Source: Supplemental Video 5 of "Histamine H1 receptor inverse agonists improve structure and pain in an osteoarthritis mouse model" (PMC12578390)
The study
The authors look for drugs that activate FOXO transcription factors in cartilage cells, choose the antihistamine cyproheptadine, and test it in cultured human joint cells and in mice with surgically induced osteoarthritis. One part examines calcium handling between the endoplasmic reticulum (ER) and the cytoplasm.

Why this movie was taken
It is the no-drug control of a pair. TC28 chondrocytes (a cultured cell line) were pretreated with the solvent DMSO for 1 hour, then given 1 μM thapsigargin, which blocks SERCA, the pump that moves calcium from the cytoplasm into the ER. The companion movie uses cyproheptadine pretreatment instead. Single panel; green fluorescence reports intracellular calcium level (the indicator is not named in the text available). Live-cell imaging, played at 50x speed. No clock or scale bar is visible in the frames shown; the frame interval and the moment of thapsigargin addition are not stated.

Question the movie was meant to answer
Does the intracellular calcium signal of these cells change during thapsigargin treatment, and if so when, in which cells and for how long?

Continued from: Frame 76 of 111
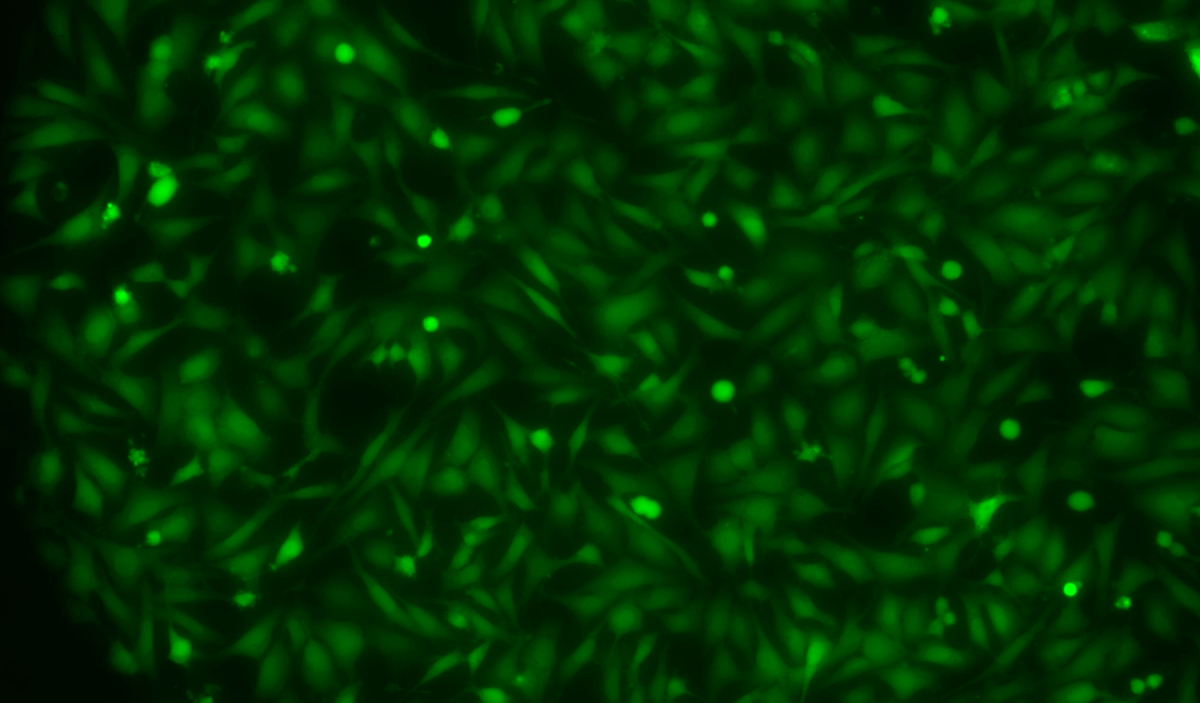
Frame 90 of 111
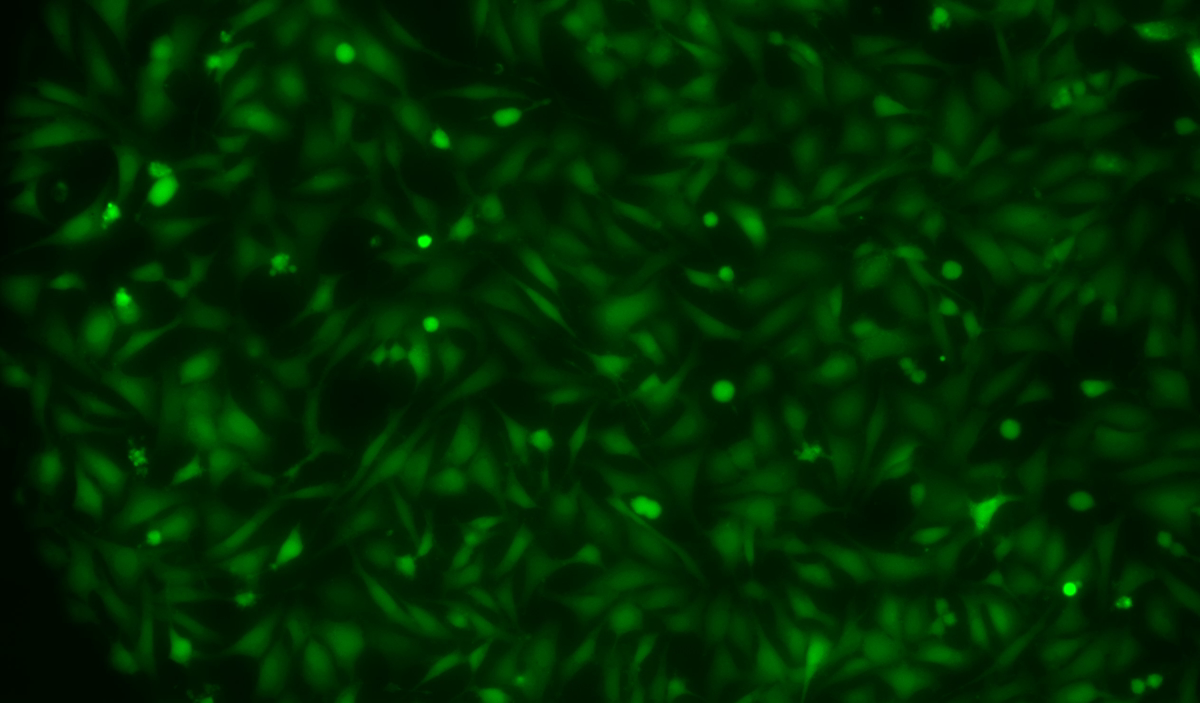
The chondrocytes keep losing cytosolic calcium, now at the steadiest and fastest pace of the decline, as export outpaces the remaining ER leak and any store-operated entry. Nearly every cell falls between frames 76 and 90, the typical one from about 2.3 to about 2.0 times rest. Cells toward the left are still near 2.7 times rest, whereas those of the right-hand sheet are near 1.5 and about one in eight there is almost back to its starting level. Rounded cells fade along with them. Photobleaching at the pace of the solvent-only companion would remove only a few percent, so most of this loss is probably real.

No spread cell fires a distinct transient here, unlike the sporadic firing before the shared rise. That silence fits drained ER stores, since IP3 receptors have little calcium to release when SERCA cannot refill the ER. Cells in the solvent-only companion keep firing throughout, which supports this, although the early events here were few and a raised background could hide small ones. The granular member of the compact pair near the left edge stays bright while its smooth partner is now dimming, so the partner still responds. Most spread cells stay flat and attached, with no visible new death.

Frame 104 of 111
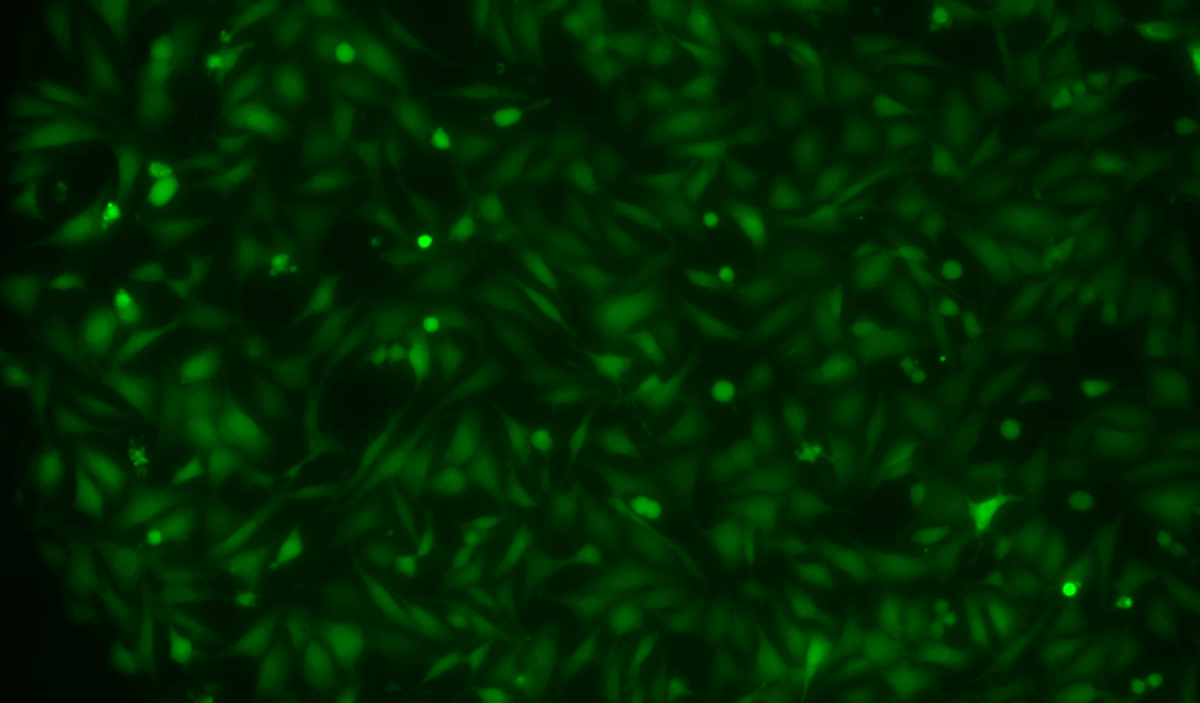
The chondrocytes go on clearing cytosolic calcium at almost the same pace, but most are still well above rest. Nearly every cell falls between frames 90 and 104, the typical one from about 2.0 to about 1.8 times its starting signal, with no distinct new transient. In the right-hand sheet about a quarter of the cells are now within a tenth of their starting level, whereas those toward the left remain near 2.4 times. The smooth cell of the compact pair and many rounded cells dim as well. Photobleaching probably contributes, but in the solvent-only companion it is several times slower than this.

The rise from rest to peak took about 35 frames, and the decline has now lasted more than 50 without bringing most cells back. If SERCA is blocked, that asymmetry suggests plasma-membrane export is working against a continuing supply. A finite ER store should contribute less and less, so some store-operated entry probably persists. In HEK-293 cells without external calcium, the thapsigargin response decays to base within 350-550 s [PMC10083721], but without a frame interval that cannot be compared here. Slow export alone could look similar, and removing external calcium would be needed to separate them.

Most spread cells keep their shapes, so this prolonged elevation has produced no general rounding or detachment.

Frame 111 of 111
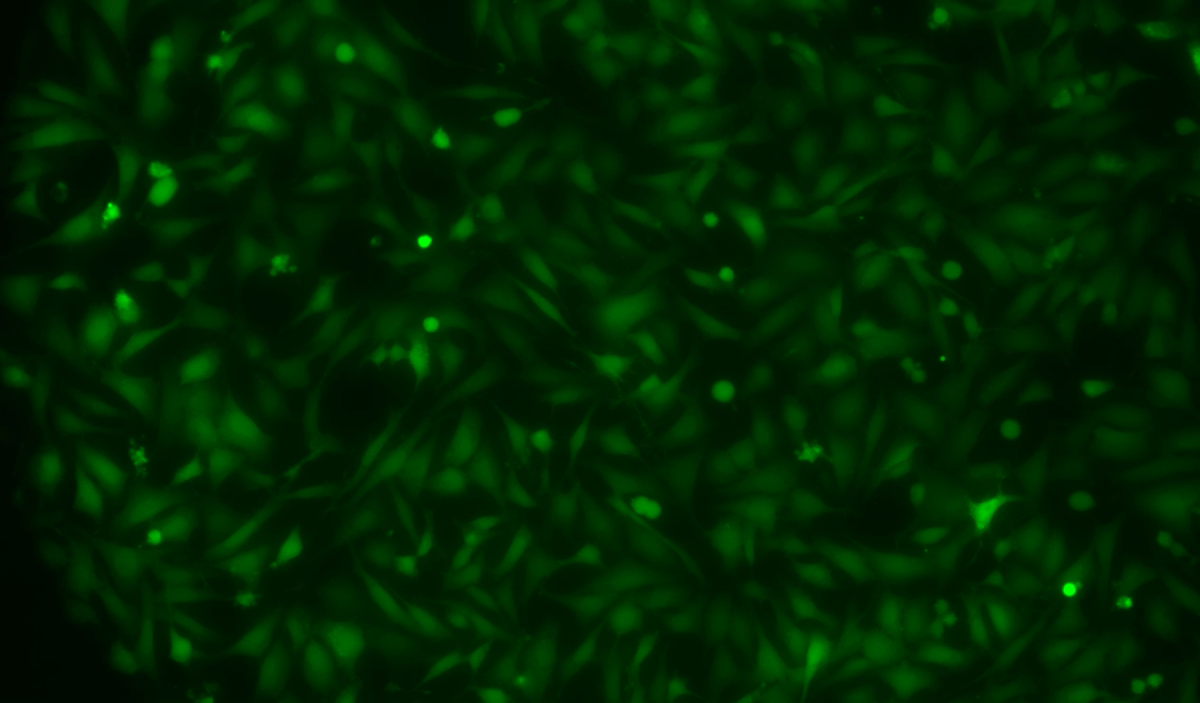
The chondrocytes end the movie still clearing calcium, with most cells above rest. Nearly every cell falls a little further between frames 104 and 111, at close to the earlier pace, and no cell fires a new transient. The typical cell finishes at about 1.7 times its starting signal, having kept roughly 40% of its rise. Cells toward the left finish near 2.3 times and those of the right-hand sheet near 1.15, many of them practically recovered. Plasma-membrane export therefore still exceeds residual ER leak and any store-operated entry; balance has not been reached.

Across the movie, nearly all cells respond together: a rise from about frame 17, about five frames after the probable addition, a broad peak near frame 51, then a steady decline that is complete in few cells. That course fits SERCA block with intact ER stores, the expected behaviour of DMSO-treated cells, and the solvent-only companion shows no such rise. The movie cannot separate ER release from entry, and bleaching may account for about a third of the late loss. In the cyproheptadine companion the layer rises only about a quarter and is back at base by the end, which fits a smaller releasable ER store or reduced leak, with correspondingly little to trigger entry. Altered indicator response or faster export could also contribute.

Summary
TC28 chondrocytes normally keep cytosolic calcium low by pumping it into the ER with SERCA and exporting it across the plasma membrane. At first the cells carry a faint, even signal, with a few isolated transients up to frame 12. A jolt of the field at frame 12 probably marks thapsigargin addition. From about frame 17 nearly all cells raise calcium together, fastest around frames 21 to 26, then more and more slowly to a broad peak near frame 51 at about 2.6 times rest. This fits thapsigargin blocking SERCA, so that ER leak goes unretrieved.

Calcium then falls steadily to the last frame without levelling off. The typical cell ends near 1.7 times rest, having kept roughly 40% of its rise. Plasma-membrane export is probably working against residual leak and store-operated entry. Judged by the solvent-only companion, bleaching explains about a third of the fall. Most spread cells keep their shape; at least one, near the upper right edge, retracts after frame 40.

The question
Yes, the calcium signal changes. Nearly all cells, spread and smooth rounded alike, rise from about frame 17 (compare frames 15 and 48), within half a frame of one another across the field. Most remain raised at frame 111, so the elevation lasts at least 90 frames; about one cell in ten, mostly in the right-hand sheet, is back near its starting level. Only the brightest, possibly saturated bodies and some granular clumps change little.

When, in frames, and in which cells are clear; real duration is not, because the frame interval is unknown and recording ends before recovery. The addition time is not stated, but the paper's histamine movie shows the same jolt at frame 12 and a response from frame 13. The solvent-only movie never rises as a layer, so attributing this rise to thapsigargin is well supported. With cyproheptadine pretreatment the layer rises only about a quarter, peaks near frame 41 and is back at base by the end. Cyproheptadine alone also raises calcium by about a quarter in its own movie, so the smaller thapsigargin response may partly reflect stores already run down during pretreatment. ER release cannot be separated from entry here.

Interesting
1. Cells start together but recover apart. Those at the right peak near frame 44 and end close to rest (about 1.15 times), while those at the left peak around frame 60 and end near 2.3 times. One angular cell at lower right keeps brightening to about frame 76 and stays bright. Export or Orai entry may vary between cells. The pattern is clear, its cause uncertain: the solvent-only movie also fades a little more on its right side, but far less than this. Test with a ratiometric indicator, calcium-free medium and a rotated dish.

2. Many smooth rounded cells brighten strongly by frame 48 and later dim, so they probably still hold ER calcium and export it. They may be mitotic or loosely attached rather than dying. Confidence is good that they respond, moderate on what they are. Test with viability and phospho-histone H3 stains. A few others are granular or blebbing, probably dying.

3. Sporadic transients precede the shared rise, and none stands out later in spread cells, whereas cells in the solvent-only movie keep firing throughout. Store depletion could silence IP3-driven firing. Confidence is low to moderate, because few cells fired here beforehand and the cultures differ in density. Test with longer baselines, IP3 receptor inhibition and an ER calcium sensor.

